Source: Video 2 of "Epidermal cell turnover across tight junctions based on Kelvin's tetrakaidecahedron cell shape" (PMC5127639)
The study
The authors image mouse-ear epidermis in 3D, in fixed tissue and in living anaesthetised mice, to ask how the tight junction barrier is maintained while keratinocytes move up through it. The barrier is a single-layered honeycomb-like mesh of tight junctions in the second layer of the stratum granulosum (SG2).

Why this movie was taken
It is part of the basic live description of the honeycomb over time. The mouse is transgenic for ZO-1, a tight junction scaffold protein, fused to the fluorescent protein Venus (green) and driven by the involucrin promoter; no other treatment is described. Green lines forming polygons are labelled tight junctions. Single panel, seen en face; two-photon z-stacks at 0.6 µm steps, processed in Imaris. The printed clock runs from 0 to 480 min, with a yellow arrowhead moving along a time bar; the interval between time points is not stated. Scale bar 30 µm. Asterisks, where they appear, are the authors' marks on polygons of interest.

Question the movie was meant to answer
Does the tight junction honeycomb in living ear skin change over several hours, and if so, how and where?

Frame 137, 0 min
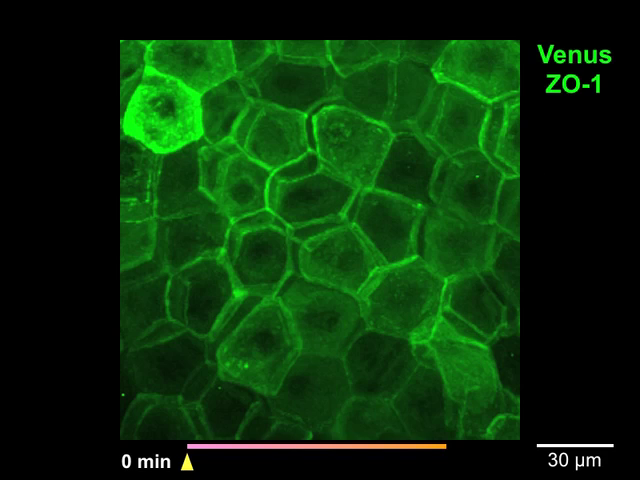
The granular-layer keratinocytes of the ear epidermis are holding a connected tight junction barrier while they differentiate and move toward the surface. ZO-1 sits beneath the membrane at these junctions, linking claudins and occludin to actin, and the claudin strands seal the gaps between neighbours. Because each SG2 cell must eventually leave the sealing layer, a successor has to join the seal before the old junction is lost. Following Venus-ZO-1 for eight hours asks whether individual polygons are remodelled during that handover, and where.

At the start, junctional ZO-1 outlines mostly five- and six-sided cells about 20–30 µm across, meeting largely at three-way corners with no obvious break. Many borders are doubled, and some cells show a smaller polygon nested inside a larger one. These could be junctions of an outgoing cell and its replacement below, or simply borders at different depths brought together in this view; one time point cannot decide.

Reporter level varies between cells: one is filled with Venus-ZO-1 around a darker, probably nuclear, area, while neighbours are dim. That probably reflects uneven involucrin-promoter activity or differentiation stage, so brightness alone is not a measure of barrier strength.

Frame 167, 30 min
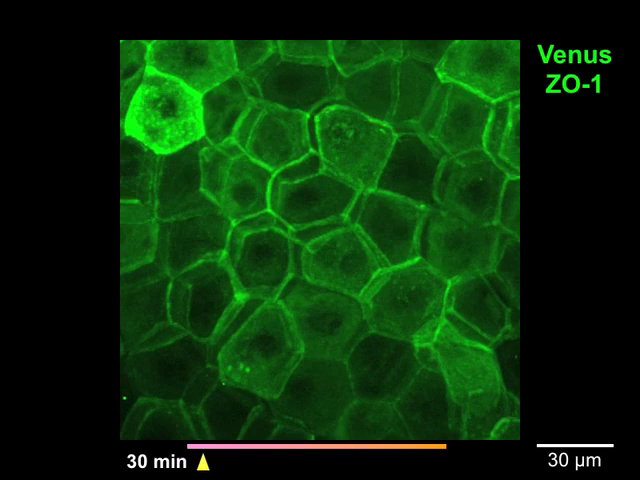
Most granular-layer cells hold the seal unchanged over this half hour, but one cell at the edge of the field, next to the brightly filled cell, appears to be giving up its junction. Its beaded border has lost more than half of its ZO-1 signal, while the parallel line about 2 µm away is as bright as before. The coarse speckles inside the same cell have faded too. That is what an outgoing junction beside a persisting one would look like, although the cell is cut off by the field edge and its whole outline cannot be checked.

Elsewhere each cell keeps its neighbours and corner contacts, and the doubled borders and nested polygons persist with nearly the same spacing, so they are not brief membrane fluctuations. That fits a slow handover between stacked cells, but equally fits fixed borders at two depths.

Inside several other cells, Venus-ZO-1 speckles have dimmed or rearranged while the junctions stay put. These may be a mobile non-junctional pool, though small changes in imaged depth could do the same.

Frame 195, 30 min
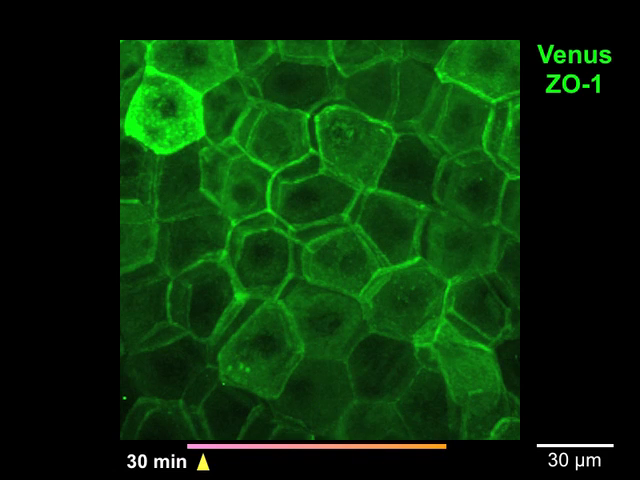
The barrier shows no change here, because the clock still reads 30 min and this is the same time point held on screen. No biological time has passed, so the identical ZO-1 mesh is not further evidence that the junctions are stable. Every granular-layer cell has the same neighbours and corners, and the doubled borders and nested polygons keep the same spacing. Whether these pairs are an outgoing cell and its successor sharing the seal, or just borders at two depths, is still open.

The faint Venus-ZO-1 texture inside some cells looks slightly different even within this one time point, which can only come from the display or video processing. That weakens the earlier suggestion of a mobile cytoplasmic pool. The fading beaded border of the edge cell is a larger change than this; if it is real remodelling, it should be gone at the next time points while its partner line remains.

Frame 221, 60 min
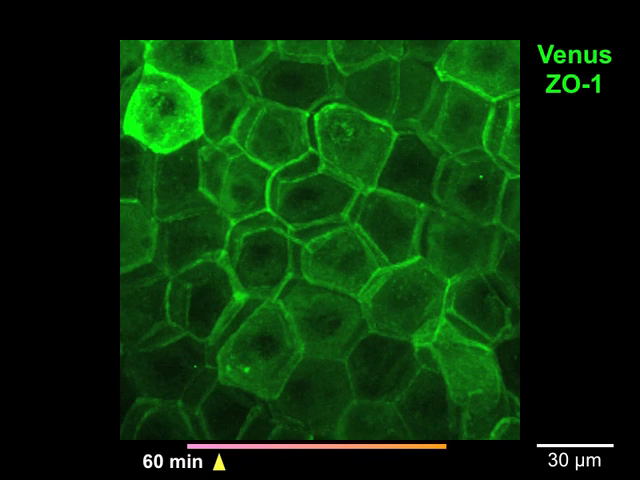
The barrier is still being held across the field, but the cell at the edge next to the brightly filled cell has now lost its own outline: one hour in, its beaded border is gone and only the parallel line remains. The lost line was the brighter of the pair at the start, its partner has kept its intensity, and the interior has become smooth. An outgoing cell has therefore probably dismantled its junction in about an hour while a neighbour's or successor's line stayed in place. The field edge hides the rest of the cell, so whether the remaining line closes around it cannot be seen.

The other granular-layer cells keep the same neighbours and three-way corners. The nested polygons in the middle of the field keep their spacing, with neither side closing in, so if these are cells handing over the seal, most are in a waiting stage longer than an hour. Fixed borders at two depths remain equally possible.

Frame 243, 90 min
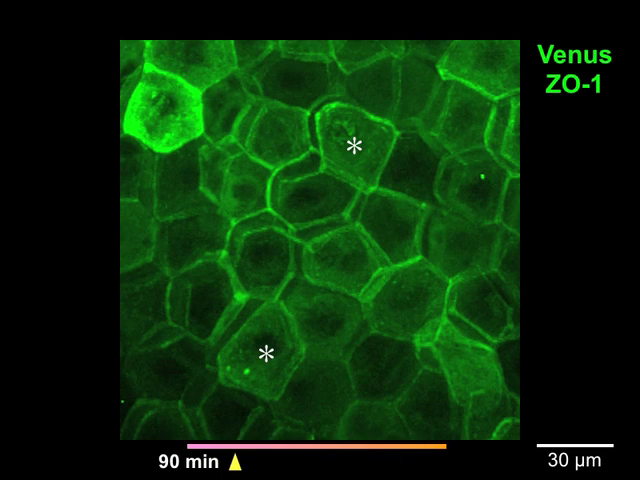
The tight junction barrier is still being held through 90 min. Apart from the edge cell that lost its outline in the first hour, the granular-layer cells keep their neighbours and corners, and junctional ZO-1 remains continuous around them. The authors now mark two large polygons, one in the upper middle and one lower down, but the cells within them have not clearly changed state. Both keep complete outer junctions.

The upper marked cell may show a slightly thicker or doubled upper border. That could be the start of a second junction below the old one, but it is too faint to separate from a change in imaged depth. A handover would be convincing if a distinct inner polygon appeared while the outer one stayed closed. The speckles inside this cell are dimmer while its junction persists, so junctional ZO-1 is the more reliable readout.

The older nested polygons remain nested, without clear merging or loss of either outline. This again points to slow turnover, or to borders fixed at two depths.

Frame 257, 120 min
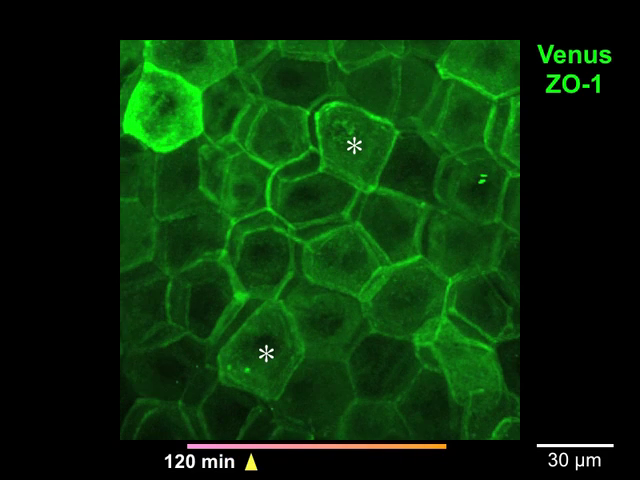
The granular-layer cells still hold the seal with the same partners two hours in. Junctional ZO-1 stays continuous around them, and no cell has gained or lost a neighbour. The nested polygons keep nearly the same spacing, so if they are successive junctions of stacked cells, neither is visibly being dismantled on this timescale.

The upper marked cell is the best candidate for early remodelling. Its upper border again looks thick and partly doubled, and its upper-left corner may bulge slightly outward. Cortical actomyosin could be reshaping this junction, or a second one could be starting to separate, but the difference is small and no closed inner polygon has formed. The lower marked cell keeps its complete outline, with faint doubling along one side that was already there.

Cytoplasmic signal changes more than the junctions do: the bright spot in the lower marked cell dims, and texture in the Venus-filled cell softens, which may only reflect imaged depth.

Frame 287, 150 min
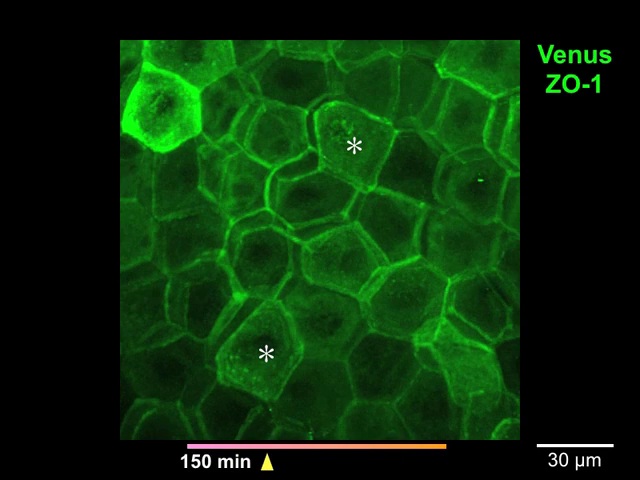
The granular-layer cells keep the barrier closed at 150 min, but the upper marked cell is beginning to lose junctional ZO-1. Its upper border has dropped by nearly a third in half an hour and its left and right borders by a little under a fifth, while junctions elsewhere hold their intensity. Loss on several sides of one cell is more than bleaching or drift would give, so the junction itself is probably starting to come apart, though the outline is still complete.

The lower marked cell shows a different change. On its lower-left side, Venus-ZO-1 has gone from a couple of bright spots to a scatter of finer puncta, and a faint line just inside the border is easier to see, while the outer junction stays complete. ZO-1 may be gathering where an inner junction will form. Vesicles or membrane folds could look the same, and in this kind of mouse brief punctate ZO-1 accumulations also appear where nerve endings are pruned (PMC6565750). No inner polygon has closed.

The older nested polygons keep their spacing, again giving no sign of either outline being dismantled.

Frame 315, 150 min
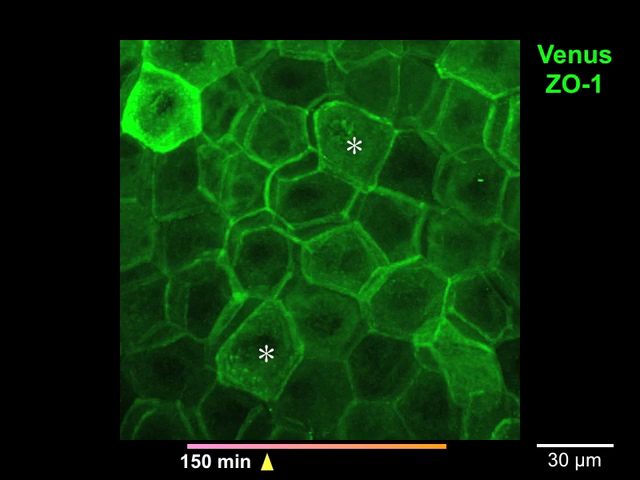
The barrier shows no change here because the clock still reads 150 min: this is the same time point held on screen, so it adds no evidence about junction stability. Every granular-layer cell keeps the same neighbours and junctional ZO-1 outline, and the nested polygons keep their spacing.

In the lower marked cell, the puncta and the faint inner line are still there, while the outer junction is complete. They therefore belong to this time point rather than to passing display flicker, but that does not show that ZO-1 is assembling a new junction. If it is, the puncta should join into a continuous inner polygon at later times while the outer one stays closed. If they are vesicles, membrane folds or an effect of imaged depth, they should scatter or fade without forming a closed outline.

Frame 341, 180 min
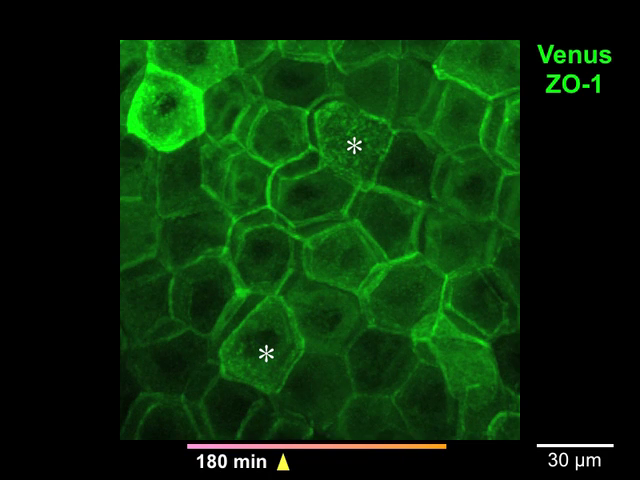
The upper marked cell has now changed state: its Venus-ZO-1 has spread from one small cluster into a coarse, speckled network over nearly its whole face, while its upper and right borders have become dimmer and beaded. Its immediate neighbours keep smooth interiors and sharp junctions, so a general shift in imaged depth is a poor explanation, though local tilt or flattening could contribute. The cell is probably reorganising ZO-1 away from its junctions, perhaps as it leaves the sealing layer and nears cornification. Internalised junction material or a wrinkling membrane could give the same texture. A second outline still lies outside its upper-left edge, but whether that carries the seal here is unresolved.

The lower marked cell keeps its closed outer junction. Its lower-left puncta are still there but dimmer and finer, spread as a grain rather than joining into an inner polygon, which weakens my suggestion that they were assembling a new junction. Elsewhere the mesh and nested polygons hold.

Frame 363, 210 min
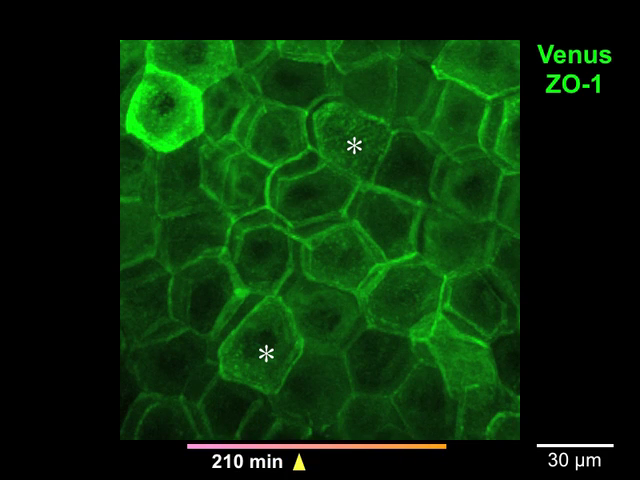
The upper marked cell is still changing, but its ZO-1 is now declining rather than spreading. The coarse network that filled it at 180 min has thinned to a dimmer, finer, slightly streaked texture. Its right border is also thinner, and its upper border is still weak and beaded. ZO-1 has not visibly returned to the junction as the internal signal fell, so this looks more like a cell losing or dispersing its ZO-1 than one repairing its border. That would fit departure from the sealing layer toward cornification, although a slightly different imaged depth through this cell could dim both pools.

The outline just outside its upper-left edge persists, making it a candidate for a junction that could keep the seal while this cell's own weakens, but I cannot trace it as a closed polygon.

The lower marked cell keeps a complete outer junction, with only scattered puncta inside. Its neighbours and the older nested polygons hold their shape and spacing, so any remodelling appears confined to single cells.

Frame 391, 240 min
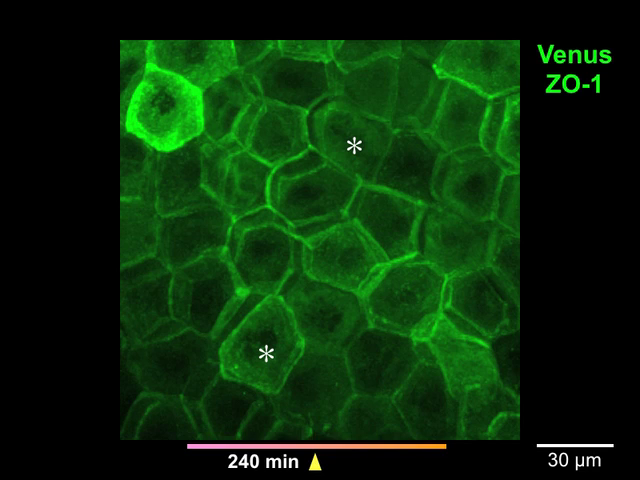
The upper marked cell has now lost most of its visible ZO-1, both inside and at its border. The fine texture left at 210 min is gone, its beaded upper and right borders have faded to faint traces, and only a diffuse, ring-like haze remains. Neighbouring junctions keep their brightness, so bleaching or a field-wide focus shift is unlikely. The cell is probably dispersing or degrading its ZO-1 as it leaves the sealing layer, although its junction moving out of the imaged depth could contribute.

The barrier does not visibly open as this cell fades. The outline outside its upper-left edge persists, and a thin line along its lower-left side is now easier to follow into the neighbouring corners. These may belong to a successor's junction, already present beneath, but the top and right sides are too faint to prove closure.

The lower marked cell keeps its outer junction, with faint doubling inside its lower-left border. The other nested polygons hold their spacing.

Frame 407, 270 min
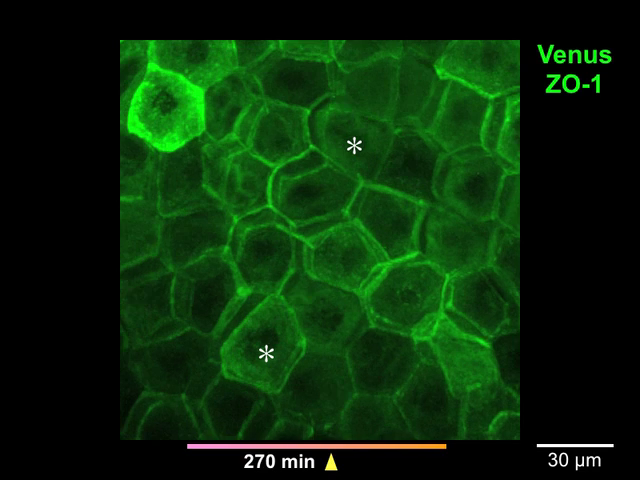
The upper marked cell has not regained ZO-1. Its ring-like haze is slightly weaker at 270 min, and its old upper and right borders remain faint traces, so the loss has now lasted at least half an hour. A brief dip in imaged depth is therefore less likely, and lasting dispersal or breakdown of its ZO-1 more likely. The line along its lower-left side and the outline outside its upper-left edge persist, consistent with another junction holding the seal, but the polygon still cannot be traced all the way round.

The lower marked cell may be starting to shift its ZO-1. Its interior looks more evenly filled, its bright puncta have faded, and its border is softer, though still closed. This could precede the kind of redistribution seen in the upper cell, but the change is small and a slight depth difference would look similar.

An unmarked cell, touching the second brightly filled cell, is doing the opposite: over the last hour its border has sharpened on two sides, with a distinct line inside its old upper edge. It may be strengthening or adding a junction. Elsewhere cells keep their neighbours, so strong ZO-1 loss is still local.

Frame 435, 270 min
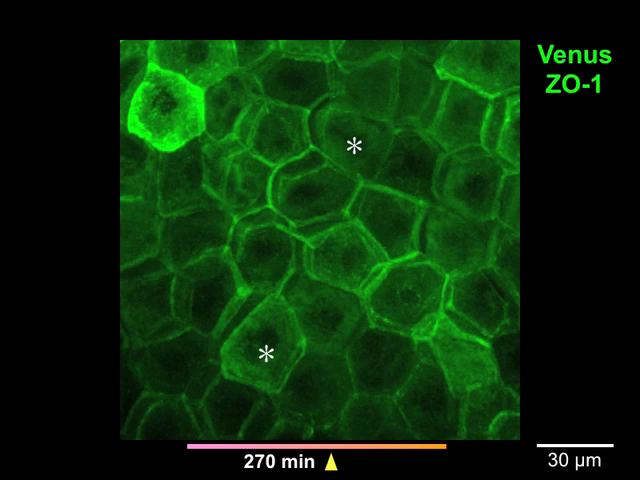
The barrier does not change here, because the clock still reads 270 min and this is the same time point held on screen. Every granular-layer cell keeps its neighbours, corners and nested outlines, but that adds no evidence that the junctions are stable, nor any extra time to the upper marked cell's ZO-1 loss.

That cell still has a faint, hazy rim, set inward from the outline beyond its upper-left edge by a darker strip. The two are separate structures, but the outer outline and the strip were already there, in the same place, when this cell's border was bright, so the outline did not form in response to the loss and may simply be a neighbour's border. In this kind of mouse new junctions form beside old ones at slightly lower depth (PMC6565750), and the study's fixed-tissue view places the inner of two outlines deeper. A handover would therefore be better supported by a line sharpening within the old cell's place than by the outer outline.

The lower marked cell keeps its closed border and evenly filled interior, so whether it is beginning the same redistribution can only be judged at later times.

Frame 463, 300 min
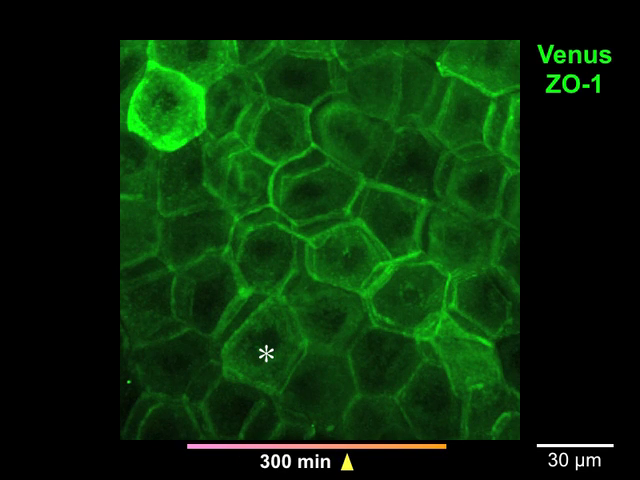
The lower marked cell now appears to be losing ZO-1 as well. Both its interior and its border have dimmed since 270 min. Along its right side the outer line, until now the brighter of a pair, has fallen to the level of a parallel line about 2–3 µm inside it. That inner line has been there from the start and has hardly dimmed, so it may be a successor's junction outlasting the old one. Bleaching or a field-wide focus change would have dimmed both. The cell is probably entering the decline the upper cell showed earlier, without an equally coarse speckled stage.

The upper cell, no longer marked, has not recovered a sharp junction. Its upper-left haze is broader and slightly brighter, so this glow may be cytoplasmic ZO-1 in a cell beneath rather than the outgoing cell's rim. The thin lower-left and right lines remain, but closure is still unproven.

The unmarked cell touching the second brightly filled cell has sharpened further: its lower-left border is more than twice as bright as at the start. Strong losses in the two marked cells therefore remain staggered and local.

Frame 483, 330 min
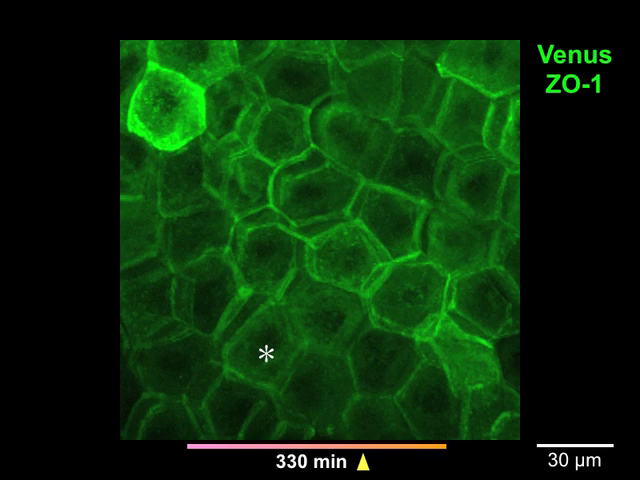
The lower marked cell keeps losing ZO-1. The speckled interior still visible at 300 min has faded to a faint haze, its upper-left border has fallen by about a third, and the outer line of its right side is now fainter than the line running inside it, though the right-hand corner still shows. Junctions a cell or two away stay bright, so this is local loss, probably dispersal or breakdown of ZO-1 as the cell leaves the sealing layer, although a shift in depth could still contribute.

The barrier shows no obvious gap here. The inner line holds along the right side, and the lower edge still has a bright line, so these may be parts of a successor's junction; the upper-left side shows no such partner.

The earlier cell has not regained its border. The haze at its upper left persists as a slightly clearer arc, so ZO-1 may be gathering at the edge of a cell beneath. In a nested cell between the two, a central bright cluster has given way to scattered puncta while both outlines hold, so internal ZO-1 changes need not mean junction loss.

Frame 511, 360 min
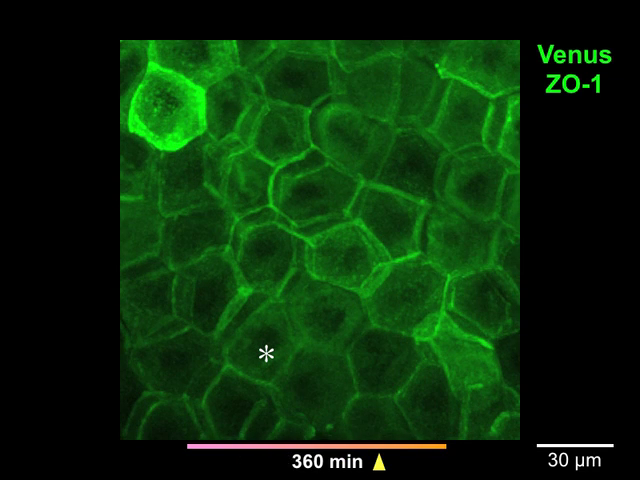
A third cell, the one touching the second brightly filled cell, appears to be losing the border it had just built up. At 330 min it had a crisp, partly doubled polygon. The line inside its upper edge has now weakened, and its lower-left border has dropped by nearly half, while its interior carries a more even, finely speckled haze. Its right-hand junction and the bright border above its upper-left corner persist, so a general focus shift is unlikely, though local depth could contribute. It may be leaving the sealing layer, with the remaining lines belonging to neighbours or a successor.

In the lower marked cell the old outer line of the right side has gone, leaving the inner partner. Its lower edge is now one bright line about 2 µm inside the old one, running on into the neighbouring junctions. On these two sides the old junction has been lost while another persists within it, as a handover would require. The upper-left side is too faint to show closure.

In the first cell's position the upper-left arc persists without sharpening into a junction. Most other nested polygons hold, so the losses remain local and staggered.

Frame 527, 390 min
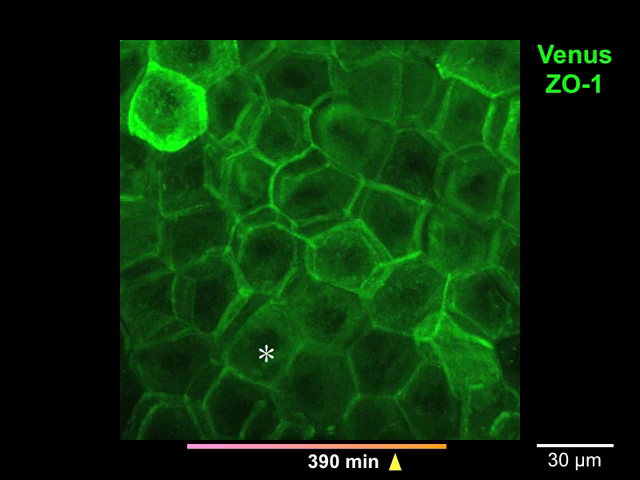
The granular-layer cells change little in this half hour, so the local ZO-1 losses seem to have entered a slower phase. In the lower marked cell's place the change now runs the other way: the inner line along its right side has strengthened, and the lower edge still runs as a thin bright line into the neighbouring junctions. Since the old outer lines have gone, this is more likely a successor's junction maturing than the outgoing cell recovering. Its upper-left side is still too faint to show closure.

The third cell, touching the second brightly filled cell, keeps its weakened borders. Its interior is more coarsely speckled, as the first cell's was while it lost its junction, so that change was not a brief fluctuation, although a lasting depth change remains possible.

In the first cell's position, the upper-left arc is slightly softer and set a little further inward, which is too small to tell from imaged depth. The thin line on its right side is steady. The nested polygons nearby keep their spacing, so any handover is uneven between cells.

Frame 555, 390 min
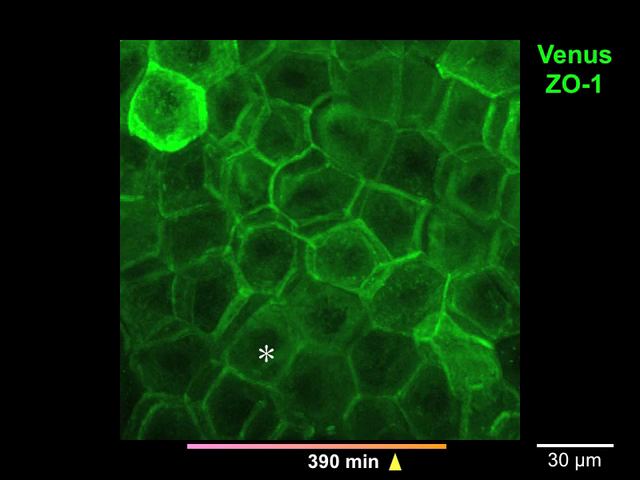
The barrier does not change here, because the clock still reads 390 min and this is the same time point held on screen. Every granular-layer cell keeps its neighbours, junctional ZO-1 and nested outlines, which adds no evidence for the slower phase I suggested; that rests on a single half-hour interval.

The lower marked cell's position holds a soft haze around a darker centre, much like the first cell's position. If the dark centre is a nucleus, the haze may be cytoplasmic Venus-ZO-1 in a living cell beneath rather than the remains of the outgoing cell, since keratinocytes degrade nuclear DNA and organelles as they become corneocytes (PMC10744242). A hollow left by a thin, out-of-depth cell could look similar. The thin lower edge and the right-hand line persist and meet the neighbouring junctions, but the upper-left side is too faint to close the polygon. A successor would be supported if the outline joined around this haze at later times.

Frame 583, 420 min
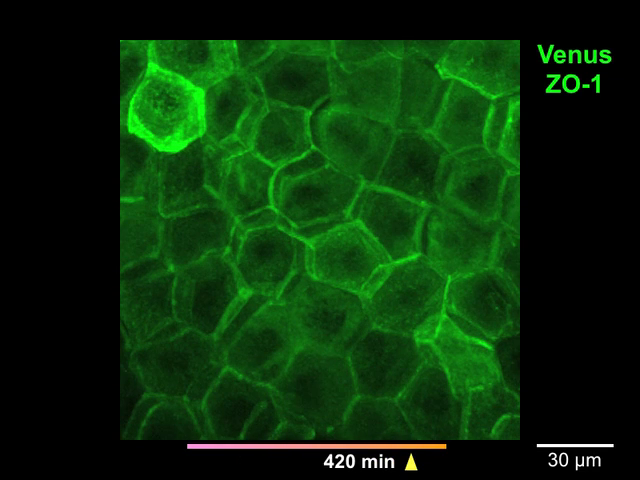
The cells that took the marked cells' places keep building up their borders slowly. In the first cell's position the thin right-hand line, which lies where the old thick border ran, is a little stronger than at 390 min. Its upper-left arc is back to the position and sharpness it had at 360 min, so the softening at 390 min was a brief fluctuation or imaged depth. The dark strip outside it is as wide as it was an hour ago, so this cell is not visibly spreading toward the outer outline. In the lower cell, no longer marked, the inner right-hand line is also slightly stronger, and the lower edge remains a single bright line. Small rises like these are convincing only if they continue.

A nested cell near the far edge of the field has an inner outline that now outshines its outer one, whereas the outer was brighter at the start. That could be a new junction forming inside an old one over hours, without the old one being lost yet.

The third cell stays speckled with weak borders. Most other cells keep their contacts, with no obvious break in the mesh.

